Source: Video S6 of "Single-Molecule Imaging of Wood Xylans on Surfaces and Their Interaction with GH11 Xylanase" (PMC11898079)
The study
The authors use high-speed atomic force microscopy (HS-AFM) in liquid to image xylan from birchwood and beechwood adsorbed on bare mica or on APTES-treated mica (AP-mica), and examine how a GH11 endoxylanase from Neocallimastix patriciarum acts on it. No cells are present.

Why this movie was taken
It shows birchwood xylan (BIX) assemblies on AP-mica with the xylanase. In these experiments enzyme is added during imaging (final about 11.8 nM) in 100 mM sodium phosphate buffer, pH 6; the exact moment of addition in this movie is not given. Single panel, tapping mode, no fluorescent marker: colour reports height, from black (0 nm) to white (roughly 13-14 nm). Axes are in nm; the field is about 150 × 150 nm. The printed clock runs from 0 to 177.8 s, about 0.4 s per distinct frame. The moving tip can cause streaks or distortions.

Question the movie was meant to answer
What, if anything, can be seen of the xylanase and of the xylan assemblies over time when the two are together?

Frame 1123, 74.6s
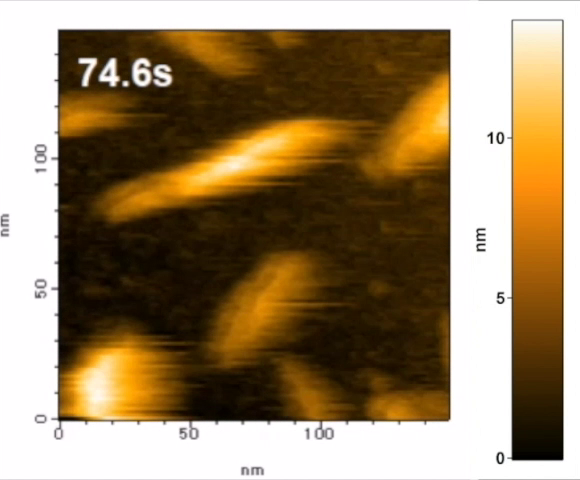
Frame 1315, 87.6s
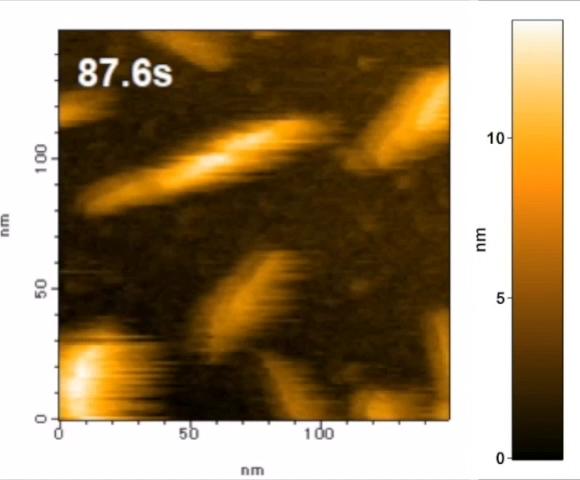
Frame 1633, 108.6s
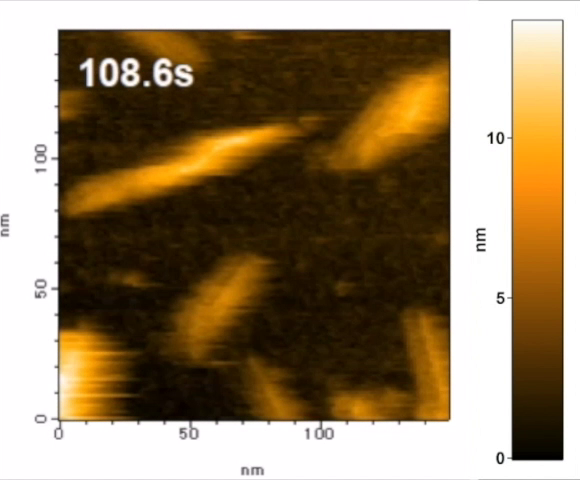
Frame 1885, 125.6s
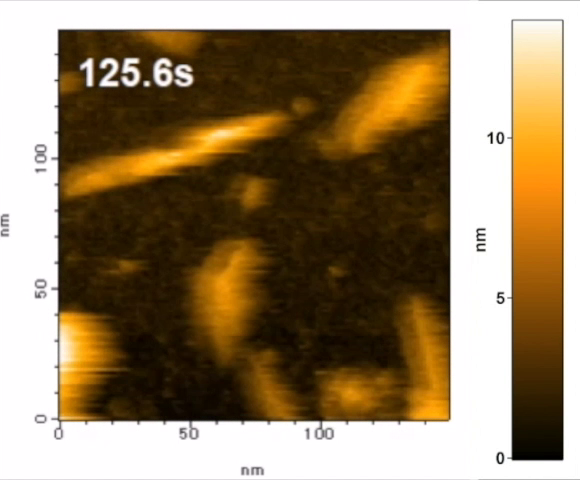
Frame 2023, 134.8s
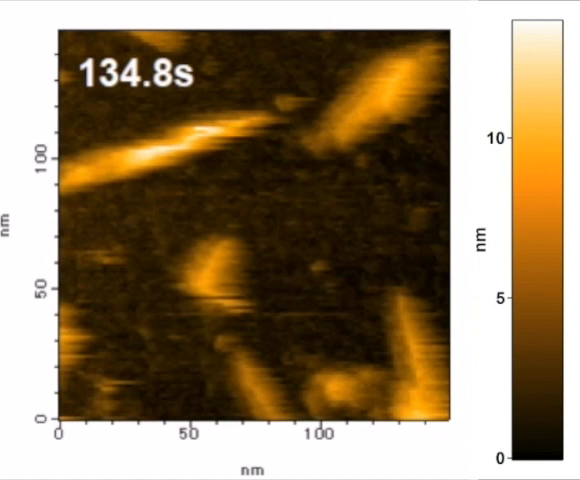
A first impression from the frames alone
One flank of the rod retreats gradually, then stops at a slim core of nearly the same height. Seen: the thicker half narrows from about 15 nm to 9-10 nm over roughly 45 s. Nearly all the loss is on one flank, the crest height barely changes, and the rod then holds this width to the end without breaking. Established: an endoxylanase can reach only exposed, sparsely substituted chains, so erosion of a bundle should start at its surface. Inference: a loosely packed or less substituted side layer may be lost, leaving a more resistant core. The slow pace and clear end point differ from the abrupt, streaked losses elsewhere. Tip peeling of a weakly held side strand remains possible, and no enzyme is seen on the flank.

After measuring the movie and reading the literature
One xylan rod thins, mostly from one side
Filmed with a xylan-cutting enzyme, one rod of wood xylan lost about a third of its apparent width over 45 seconds, mostly from one side, but the same rod already looked narrower in the paper's no-enzyme film, so only some 2-3 nm is likely real loss and its cause is untested.

The tests that would settle the cause cannot be run here: long no-enzyme imaging of this rod, inactive enzyme, varied force. And the one other rod measured flank by flank, in S9, thins from both edges. What follows is one rod of one.

The rod does look thinner. Registered on substrate grains, its thick half stays 18.7 nm wide for 83 s, narrows to 12.1 nm by about 127 s, then holds 12.8-13.4 nm; at half height, 14.6 to about 9.7 nm, the reader's figures. A ramp and four or five small steps fit equally well.

Two details need correcting. About 65-85% of the loss is on the upper flank; the lower flank moves first. And the crest is not simply preserved: it drops 11% in the thick half and 29% at the right end, and shifts 3-5 nm sideways. The surviving ridge is a neighbouring one.

The key control is that no-enzyme movie S11 ends on the same field. There the same rod is already only 14-15 nm wide and about 8-9.5 nm high, against 18-19 and 10 nm at the start of S6. A neighbour is also wider and taller in S6, and in S12, without enzyme, a rod gains about 20% in width and height in 5 s. So imaging state explains part of the starting width.

It does not explain all. The right bundle keeps its shape while the rod narrows, and the rod's left section barely changes. Measured from a speck at the rod tip, the lower flank merely returns to its no-enzyme position, but the upper flank ends about 2-3 nm inside it. That excess rests on one speck, one S11 frame overlaps it, and the left section disagrees by 1-3 nm, so it is suggestive only.

I judge some true local loss likely (65%) and an enzyme contribution undecided (40%). No enzyme was resolved at the flank; a neighbour starts shrinking about the same time, which fits enzyme or tip force. The 'loose layer over resistant core' is untested, and S9, which slims to 6.5 nm and regains 9.6 nm, warns against reading a slim stage as an end point.

The source already reports gradual shrinkage levelling off (Fig. 3, Fig. S5), tip distortion and edge-first attack on xylan crystals. Lateral stripping with the interior kept is known for cellulose (PMC8576811). What is left is a flank-resolved single case of a known kind.

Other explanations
A. Tip peeling or sliding of a side strand without catalysis: about 35%. For: the paper allows tip distortion; streaks; 4-5-step fit. Against: 83 s of steady scanning without loss; paper reports stability without enzyme, though the matched field is only about 6 s. Not excluded.
B. Tip-shape or feedback change (apparent only): about 25% as whole cause; very likely the reason for the S11-S6 offset. For: the neighbouring lower rod is also wider and taller in S6 (16-17.7 -> 20 nm, 4.8 -> 5.4 nm); in S12 without enzyme a rod goes 10.2 -> 12.6 nm wide and 7.8 -> 9.3 nm high in 5 s; S9 regains width. Against: right bundle unchanged during 83-121 s; right end (7 nm high) also loses its flank, so a double tip reaching only taller objects does not suffice.
C. Adsorbed layer gained before S6 and later lost: about 10%. Against: other objects are wider too.
D. Slow-scan drift compression: under 5%. Real in S11 at 31.8 s (9.1 nm while the field moved), but here sustained over many scans.
E. Rolling or twisting: about 10%. For: ridge shifts sideways. Against: area and volume fall about 30-40% without height gain.
(Rivals may act together; figures need not sum to 100.)

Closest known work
PMC11898079 (source; opened in full): same system; gradual shrinking to a slim, level remnant and edge-first attack already stated or cited; lacks flank-resolved widths and this rod.
PMC8576811 (passages opened; nearest in kind): dispersed cellulases thin cellulose fibres laterally by ablation of surface fibrils with the interior largely intact, volume loss continuous. Differs: cellulose, processive enzyme mix, slower.
PMC4828794 (passages opened): CBH I peels microfibrils; differs in substrate, enzyme, time scale.
PMC5815216 (passages opened): LPMO with or without Cel7A thins and splits cellulose ribbons over hours; early width gain attributed to enzyme binding (compare rival C).
One search for xylan HS-AFM degradation returned only the source on this topic. Left as new: the flank-resolved course of a single xylan rod, n = 1, and the S11-S6 same-rod comparison.

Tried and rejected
Thick-half fits after 132 s in a check were invalid (clock digits in profile); redone masked. Lower-left aggregate as dilation control: drifts out of frame. Area not used after about 125 s (left end leaves the frame). S11 at 31.8 s, first read as a slim rod before enzyme, is scan distortion. In a check the speck was mislocated in S11 frames 460 and 470, and frames 510-520 were left out of the quoted ranges because they follow field movement (510: upper 7.3, 520: 9.4 nm; 510 overlaps the S6 value and counts against the excess). The S11 overlay in a check was registered on the whole image including the rod, hence a check. S8/S9 scales are approximate, trends only.

